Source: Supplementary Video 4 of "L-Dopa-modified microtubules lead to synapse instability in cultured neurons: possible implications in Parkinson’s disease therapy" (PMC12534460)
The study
The authors treat cultured mouse hippocampal neurons with L-Dopa, a Parkinson's disease drug and tyrosine analogue that the enzyme tubulin tyrosine ligase (TTL) can attach to the end of α-tubulin. They examine microtubules, dendritic spines and synapses in normal neurons and in neurons lacking enzymes of the tubulin tyrosination cycle.

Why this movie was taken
It is the L-Dopa-treated TTL-knockout condition, in a set with wild-type and untreated neurons. It shows a dendritic segment of a neuron after 18 days in culture, incubated with L-Dopa for 1 h before filming (0.4 mM in the figure legend, 4 mM in the imaging methods). LifeAct-RFP (magenta, upper panel) labels actin, which is enriched in dendritic spines; EB3-YFP (green in the upper panel, gray alone in the lower panel) labels growing microtubule plus ends. Spinning-disk confocal maximum projection of 4 planes, one frame every 5 s for 5 min; clock in min:s. Scale bar 5 µm. Any arrows were added by the authors.

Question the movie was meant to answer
How do growing microtubule ends behave in this dendrite, and do they enter spines during filming?

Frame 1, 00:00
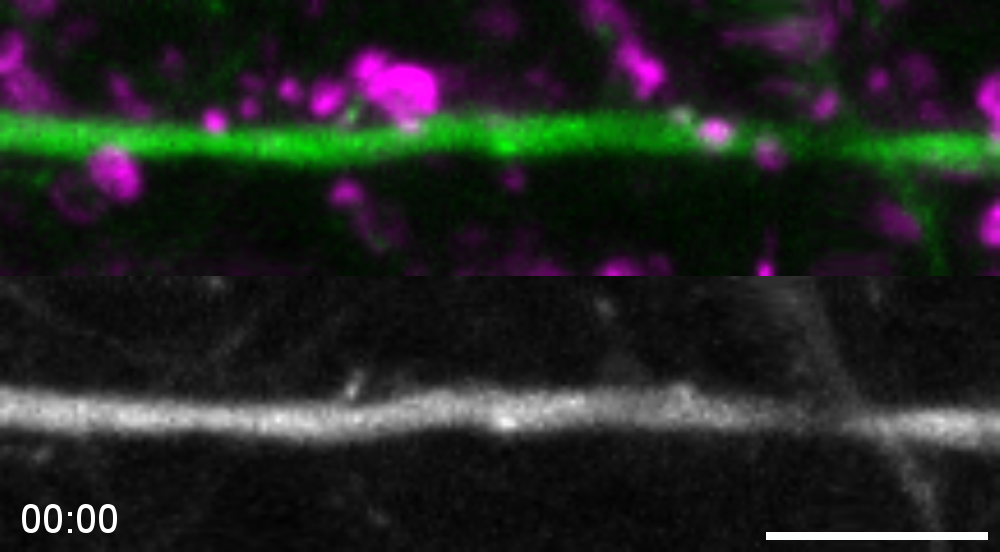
This dendrite is a shaft packed with microtubules, flanked by actin-rich spines that carry most excitatory synapses. EB3 binds the stabilising cap of a growing microtubule, so each growing plus end should appear as a short moving comet that vanishes when growth stops. In other neurons, a minority of these ends turn briefly into spines, guided by actin, and such visits are linked to synaptic activity and cargo delivery. The tubulin tail normally cycles: its terminal tyrosine is removed and TTL replaces it. Without TTL, detyrosinated tubulin accumulates and L-Dopa should not be added by this route, so the movie tests whether the drug changes plus-end growth or spine entry independently of TTL.

At the start, EB3 fills the shaft almost continuously, probably soluble or lattice-bound protein plus overlapping comets, with only a few brighter spots, one at mid-segment. LifeAct marks round spine heads close to the shaft and one very large actin-rich mass that may be several spines; some surrounding puncta may belong to other neurites. Beside that mass, a short EB3 streak stands just outside the shaft with little actin. It could be a plus end entering a protrusion, but a single frame cannot show growth or direction.

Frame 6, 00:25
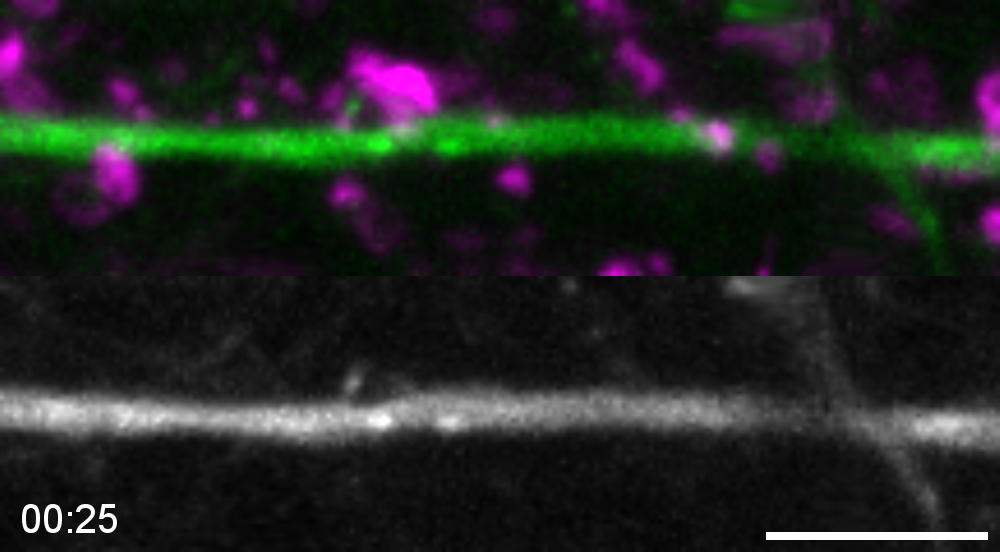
A plus end has probably just grown out of the shaft of this dendrite beside the actin-rich mass. The EB3 streak seen there at the start fades by 00:05, but by 00:15 an EB3 spot sits at the upper shaft edge beneath its position, and by 00:20 it bulges slightly from the shaft. At 00:25 a separate streak stands about 0.4 µm farther out, where the first one was. This sequence fits one microtubule turning out at a site used before, rather than a focus change alone, although no spine head has been reached.

Other ends grow inside the shaft. Two compact EB3 spots lie there at 00:25, on either side of the mass's base. One may have come about 1.3 µm from a spot on the same edge at 00:20, heading the opposite way to the other; the second could instead be the 00:20 upper-edge spot 0.9 µm on. Each pairing rests on two time points, so direction is uncertain, though mixed microtubule polarity is known in dendrites. The bright spot seen at the start was gone by 00:05, as expected if its cap was lost or it left focus.

LifeAct brightens in one spine below the shaft while some spots above it dim; actin remodelling or a small focal shift could produce this. No EB3 is visible in that spine.

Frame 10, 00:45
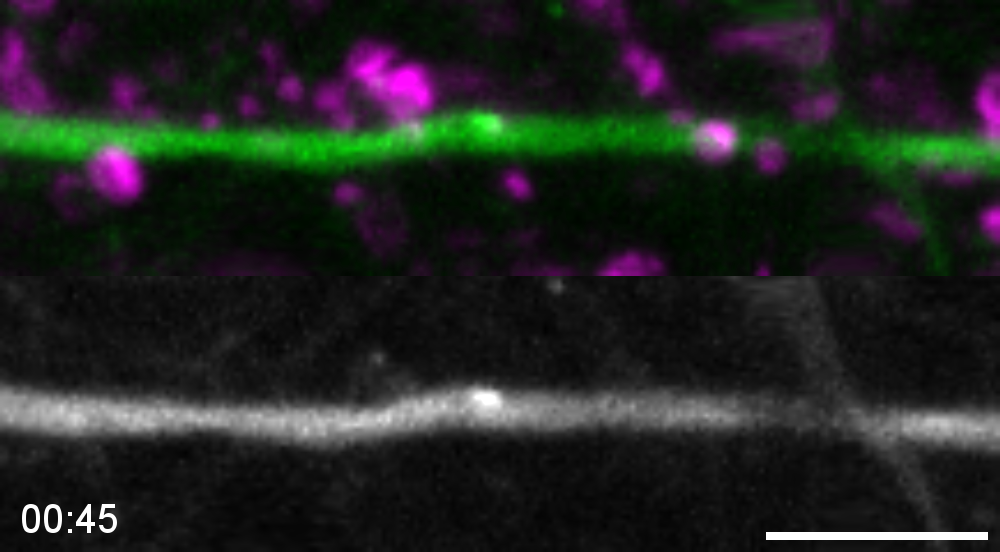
A growing microtubule end is probably pushing out of the shaft through a protrusion into the large actin-rich mass. The streak seen at 00:25 becomes a compact EB3 spot about 0.5 µm farther out at 00:30, advances less by 00:35, weakens at 00:40, and at 00:45 is again as bright as at 00:35 and slightly deeper. It covers about 0.8 µm in all, mostly in the first 5 s. From 00:35 it overlaps strong LifeAct between two lobes of the mass, so the tip has probably reached actin-rich spine material and slowed there, although the projection could superimpose separate structures. The mass resolves into those two lobes, supporting the idea that it contains more than one spine.

In the shaft, EB3 spots mostly change position too abruptly to track. The two spots of 00:25 are no longer separable at 00:30. Bright EB3 appears beside a small LifeAct punctum at the shaft edge at 00:35 and 00:45, with little between. Two plus ends may have reached the same spot, possibly a spine base, but no entry is visible there.

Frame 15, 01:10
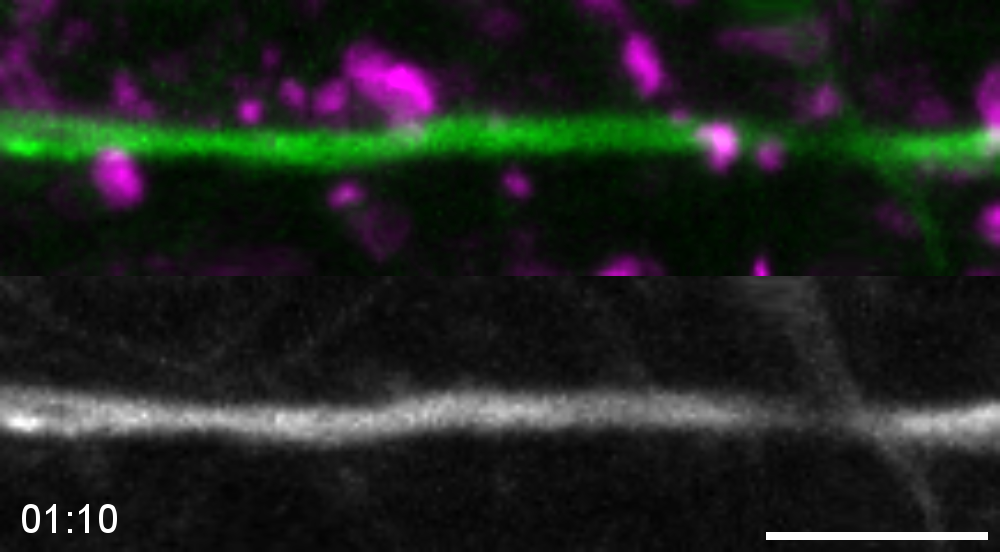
A growing plus end runs along the shaft while another lingers in the actin-rich mass and is then lost. The bright EB3 spot of 00:45 shifts by about 1.2 µm to its 00:55 position, dimming in between. That is roughly 0.1 µm/s, typical of dendritic comets in other neurons, and it heads away from the mass. It therefore passes the small LifeAct punctum. By 01:00 only a faint patch lies ahead of it.

At the mass, the EB3 spot moves slightly deeper over strong LifeAct at 00:50, appears as a curved streak leading back toward the shaft at 00:55, and is gone from 01:00 onward. This supports a brief microtubule visit to a spine, probably ended by catastrophe, though loss of focus remains possible. The mass itself persists, its lobes less distinct.

Beyond the crossing neurite, a third plus end grows the same way along the shaft. Its EB3 spot is at the crossing at 00:55 and advances in three steps to the end of the segment by 01:10, about 2.3 µm at 0.15 µm/s. A bright spot at the opposite end at 01:10 is another microtubule. No other spine entry is clear.

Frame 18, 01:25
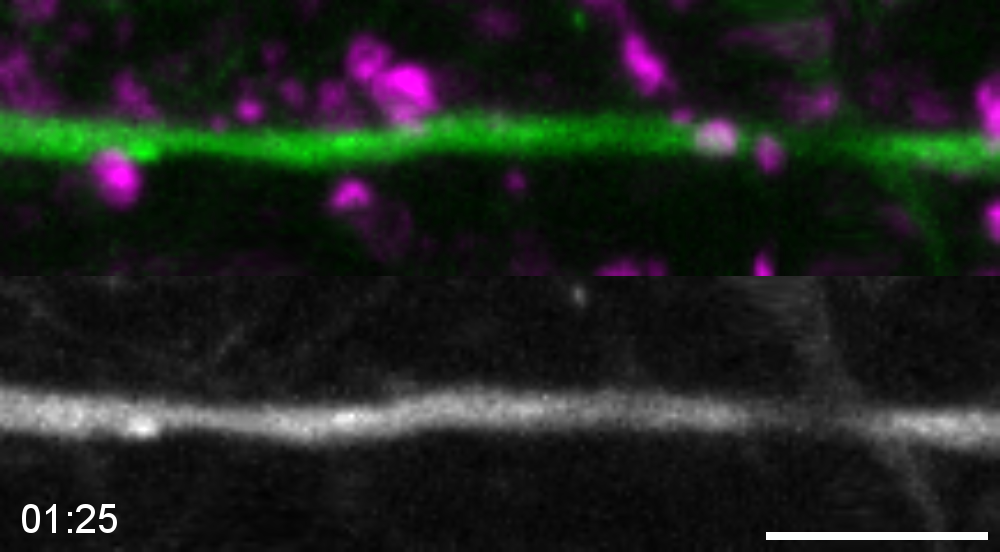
A growing plus end passes the base of a spine without turning into it. The bright EB3 spot near the end of the segment at 01:10 advances about 1.1 µm by 01:15, continues as a weaker spot along the lower shaft edge at 01:20, and brightens just beyond the large spine below the shaft at 01:25, about 2.8 µm from its start. The even steps along one edge make this probably one microtubule, averaging about 0.18 µm/s. No EB3 enters the spine head, so passing close to a spine is evidently not enough for entry; in other neurons, actin and spine activity help decide.

A fainter EB3 spot, clearest at 01:20 and 01:25, probably creeps the same way toward the large actin-rich mass at under 0.1 µm/s. No new streak enters the mass, whose two lobes separate again, supporting neighbouring spines. An EB3 spot well outside the shaft at 01:25 probably belongs to another neurite.

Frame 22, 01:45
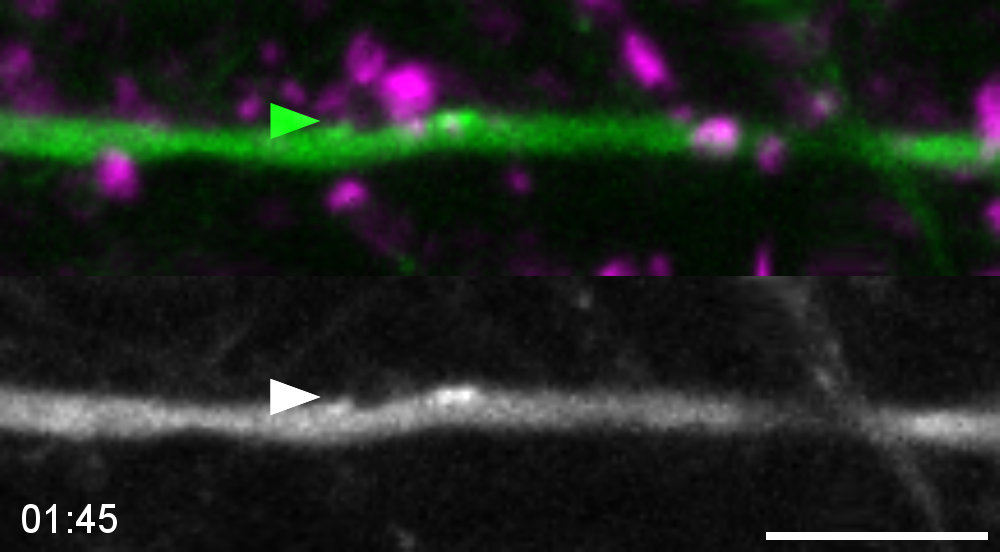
One microtubule grows steadily along the shaft and by 01:45 its plus end is turning out of it, toward the actin-rich spines. The EB3 comet that passed the large spine at 01:25 advances about 1 µm every 5 s, roughly 4.5 µm in 20 s (0.22 µm/s). The comet crosses from the shaft's lower edge to its upper edge by 01:40, then dims into a small bump outside the shaft at 01:45, where the authors' arrowhead appears. This is the upper-edge site from which EB3 left the shaft at 00:20–00:25, so a second plus end is probably taking the same exit. The bump faces weak LifeAct signal beside the large mass; it could be the start of spine entry, but it has not reached a spine head.

A second plus end, probably the slow one seen earlier, reaches the base of the mass at 01:40 and moves about 0.7 µm past it by 01:45, overlapping some actin but staying in the shaft. The brief spot farther along at 01:35 is probably a different microtubule.

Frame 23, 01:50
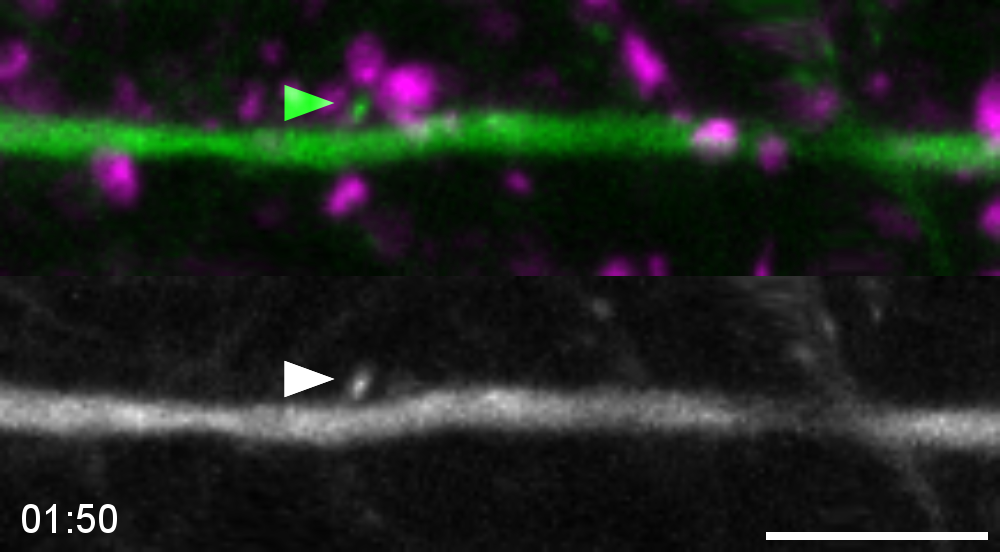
The growing microtubule has now left the shaft, and its plus end is inside a protrusion leading toward the actin-rich spines, probably a spine neck. The small EB3 bump of 01:45 has become a separate comet about 0.7 µm farther out, elongated along its outward path. That is about 0.14 µm/s, slower than the 0.22 µm/s run along the shaft, perhaps because the microtubule bent or met actin. The gap behind the comet fits EB3 marking only the growing cap, while the older lattice that should link it to the shaft stays unlabelled.

The comet lies where LifeAct is weak, between the two lobes of the mass and pointing more toward the smaller, outer one, so it has not clearly reached a head. This strengthens the entry suggested earlier, though overlap with another neurite is still possible.

The second plus end probably continues along the shaft past the mass, about 0.7 µm on and dimmer. LifeAct in the neighbouring spines changes little, so no actin response is evident yet.

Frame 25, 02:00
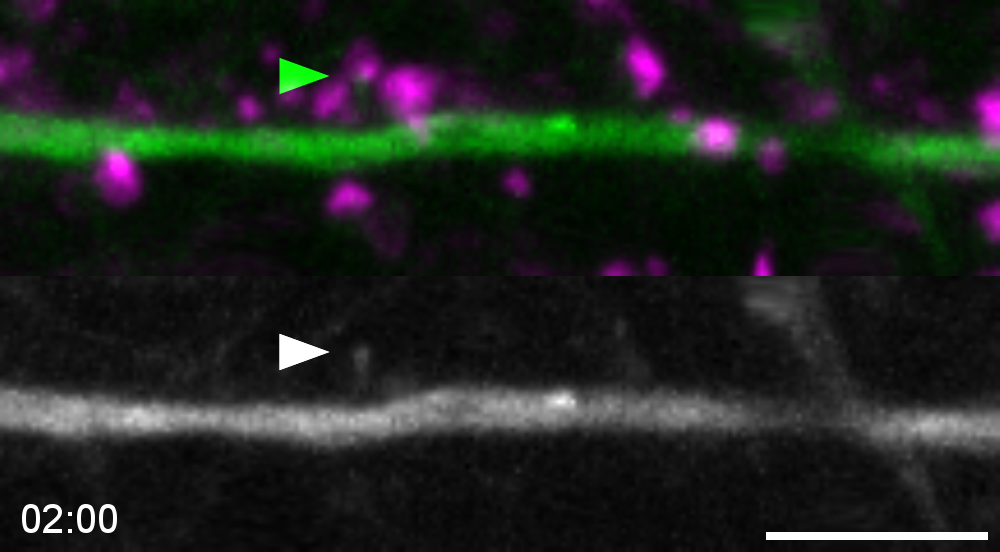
The growing plus end reaches the base of the smaller, outer actin-rich head, making this the clearest case so far for microtubule entry into a spine. Its EB3 comet moves outward about 0.5 µm by 01:55 but only 0.1–0.2 µm more by 02:00, where its tip overlaps the near edge of that head's LifeAct. EB3 is also much dimmer than at 01:50, so growth is probably slowing and the cap shrinking as the microtubule meets dense actin, although a tilt out of focus could also dim it. It has not clearly penetrated the head.

The second plus end continues past this cluster, advancing about 1.4 µm in 10 s (0.14 µm/s) and brightening, so growth persists in the shaft as the spine-directed end slows.

LifeAct weakens in the outer head and is stronger in a neighbouring spot, which the arrowhead partly covered earlier. Since the spine below the shaft also changes shape without visible EB3, this may be ordinary spine motility rather than a response to the microtubule.

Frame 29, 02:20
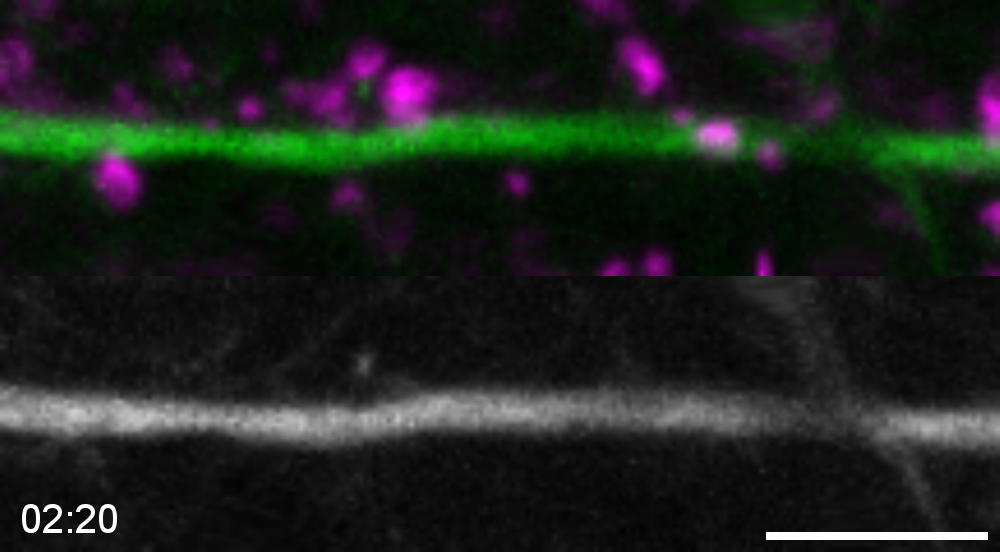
EB3 persists in the protrusion, but its outward advance reverses, so this is probably not one plus end growing throughout. The signal dims at 02:05 as it overlaps the outer head, then a faint spot about 0.5 µm beyond its 02:00 position lies over that head's far edge at 02:10, so the tip may have entered the head. At 02:15 EB3 is about 0.5 µm closer to the shaft again, and by 02:20 it is a brighter, compact spot between the heads. A shrinking microtubule normally loses EB3, so this is more likely rescue after catastrophe or a second plus end on the same path; actin pulling the tip back, or a focus change, remains possible.

The second plus end grows another 2.7 µm along the shaft (0.18 µm/s), meets a small actin punctum at the shaft edge at 02:15, and is lost by 02:20, without visible entry.

The smaller spine across the shaft from this cluster steadily loses more than half its LifeAct with no EB3 inside. The visited head's LifeAct shows no sustained change, and its neighbours stay about level or dim slightly, so no microtubule-specific actin response is evident.

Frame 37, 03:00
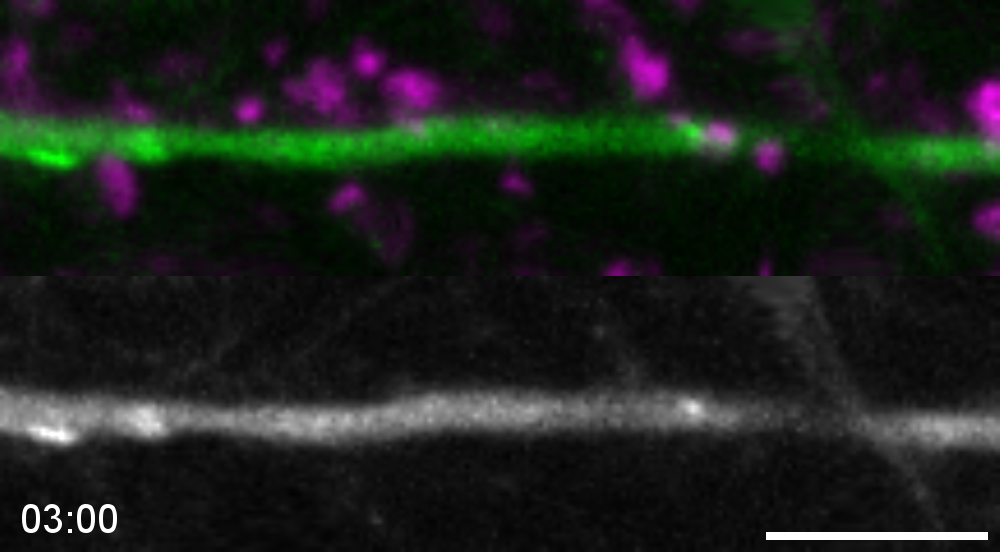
The visit to the spine cluster ends, and growth continues in the shaft. EB3 in the protrusion moves about 0.4 µm outward again by 02:25, reaching the edge of the outer head's actin as it dims, and is no more than a haze at 02:30. Renewed outward movement favours a rescued or second plus end over a tip being pulled back; it probably then lost its cap, though loss of focus is possible. The outer head's actin remains after EB3 disappears.

Farther along the shaft, another plus end is bright at 02:30 and grows along the upper edge, covering about 3.6 µm by 03:00. It runs at roughly 0.17 µm/s until 02:45, then dims and slows to well under 0.1 µm/s between 02:45 and 02:55. It then brightens beside the actin punctum where an earlier comet was lost, without visible entry.

At 03:00 two bright comets flank the base of the spine below the shaft. One may have advanced from a weak spot at that base at 02:55; the other appears abruptly, perhaps from outside the field. Neither enters. That spine narrows and loses LifeAct, but other heads dim too, so bleaching or focus may contribute.

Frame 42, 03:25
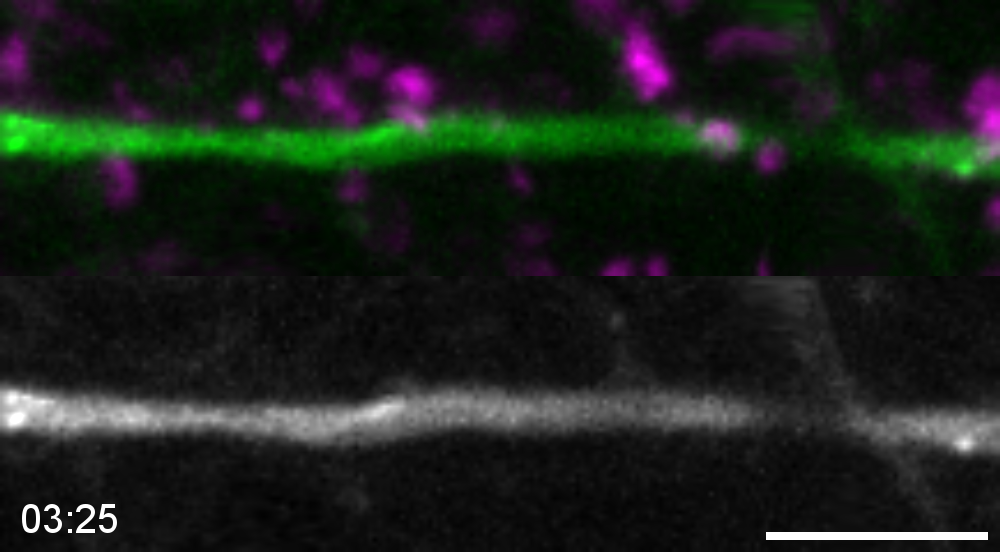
Plus ends keep growing along the shaft, and one is now heading toward the spine cluster visited earlier. The comet beside the actin punctum at 03:00 does not stop there. Its tip passes the punctum and probably a second one, then fades by 03:20 in the thin, dim stretch before the crossing neurite, covering about 2.4 µm in 15 s (0.16 µm/s). These puncta therefore neither capture nor block this microtubule.

Of the two comets flanking the spine below the shaft, only one spot just past its base is clear at 03:05. It lingers and weakens until 03:15, suggesting stalled growth or successive overlapping ends; again, none enters.

A weak EB3 spot at 03:10 and 03:15 brightens at 03:20 and advances about 0.7 µm by 03:25 (0.14 µm/s), so its growth speeds up as its cap becomes easier to see. It becomes a streak slanted toward the upper shaft edge, with its tip near the actin at the base of the largest head in the cluster. This angle could precede entry, but the end is still in the shaft. The bright spots at both ends of the segment at 03:25 are probably other microtubules. The one beyond the crossing neurite has probably come about 0.6 µm inward from the segment's end since 03:20, opposite to most comets here.

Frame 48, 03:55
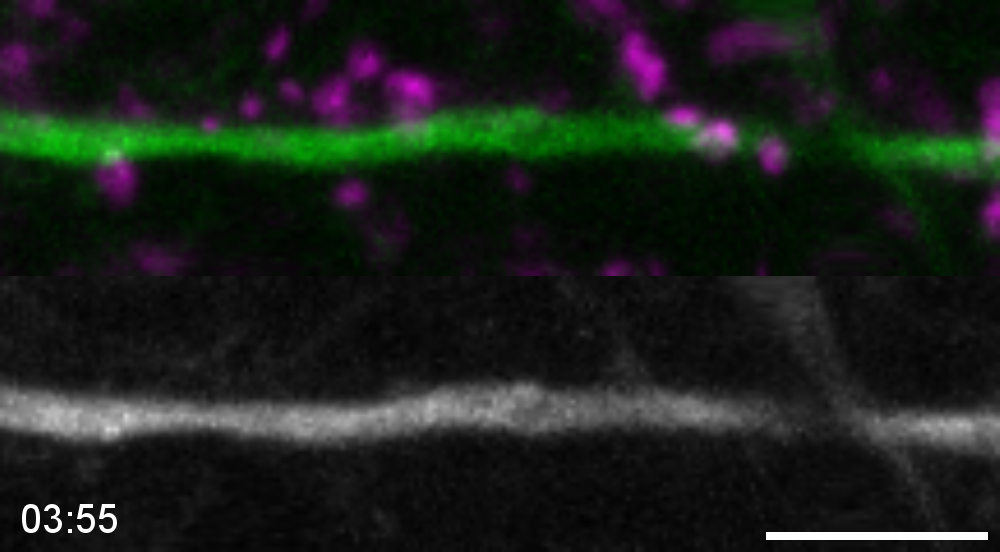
Plus-end growth stays mostly within the shaft, although one microtubule has just reached a spine base. The comet heading for the spine cluster at 03:25 does not enter. It passes the largest head's base and continues along the upper shaft edge for about 2.4 µm in 10 s (0.24 µm/s), then is lost by 03:40. The slanted approach therefore did not predict entry. A second EB3 spot appears near where it was lost at 03:50 and is only a faint patch slightly farther on at 03:55, so another plus end may be using the same track. Beyond the crossing neurite, the bright comet of 03:25 moves another 0.7 µm the opposite way by 03:30, the best evidence so far that some microtubules here have reversed polarity.

Elsewhere, an EB3 spot shifts about 0.7 µm between 03:45 and 03:50 into a small bump outside the upper edge, then disappears, perhaps a failed exit. On the opposite edge, a plus end probably advances about 2 µm between 03:45 and 03:55 (0.2 µm/s) to the spine below the shaft, where it overlaps the near edge of the LifeAct but not the head. That spine's actin has stopped declining, so bleaching alone is unlikely to explain its earlier loss.

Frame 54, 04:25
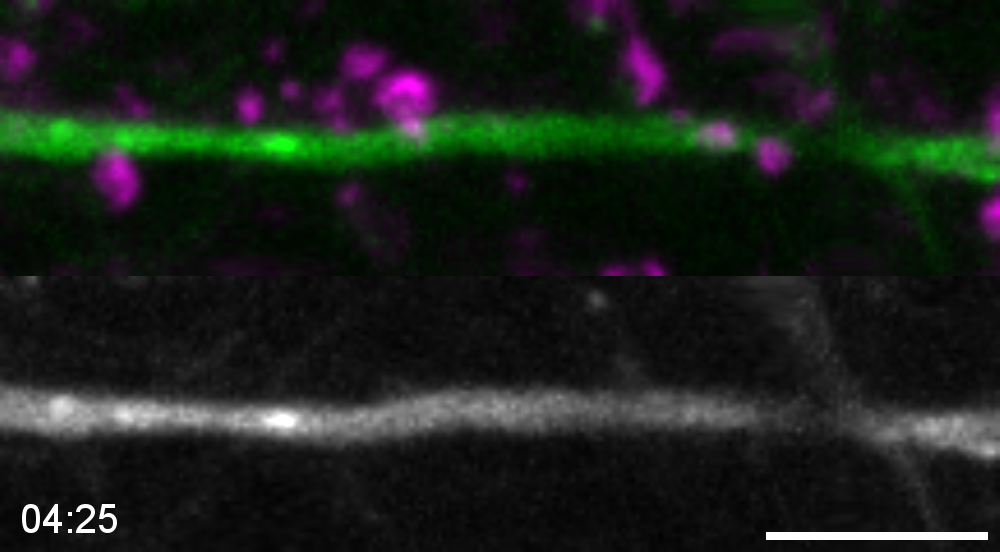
A plus end makes one of the longest continuous runs so far, without turning into a spine. Its EB3 comet, first clear at 04:00, passes above the base of the spine below the shaft by 04:10 and covers about 5.7 µm by 04:25. It slows from about 0.3 µm/s to little over 0.1 µm/s, dimming at 04:20 before brightening again, so the growing cap probably weakened and recovered, though focus may contribute. Two fainter EB3 spots behind it at 04:25 suggest other microtubules growing in the same stretch.

The plus end at the spine base at 03:55 has left that base by 04:00, with at most a weak patch just past it, so the contact did not become entry. A small EB3 bump stands at the upper edge at 04:00, where one stood at 03:50, and is lost within 5 s, possibly another failed exit at the same place.

That spine's LifeAct brightens sharply from 04:00, just after the EB3 contact, and it later elongates, while the largest head in the cluster enlarges and becomes ring-like. In other neurons, spines enlarge after microtubule entry (PMC3214068), so a link is conceivable, but this is one coincidence. Neither head contains visible EB3, so this remodelling does not appear to require a microtubule inside.

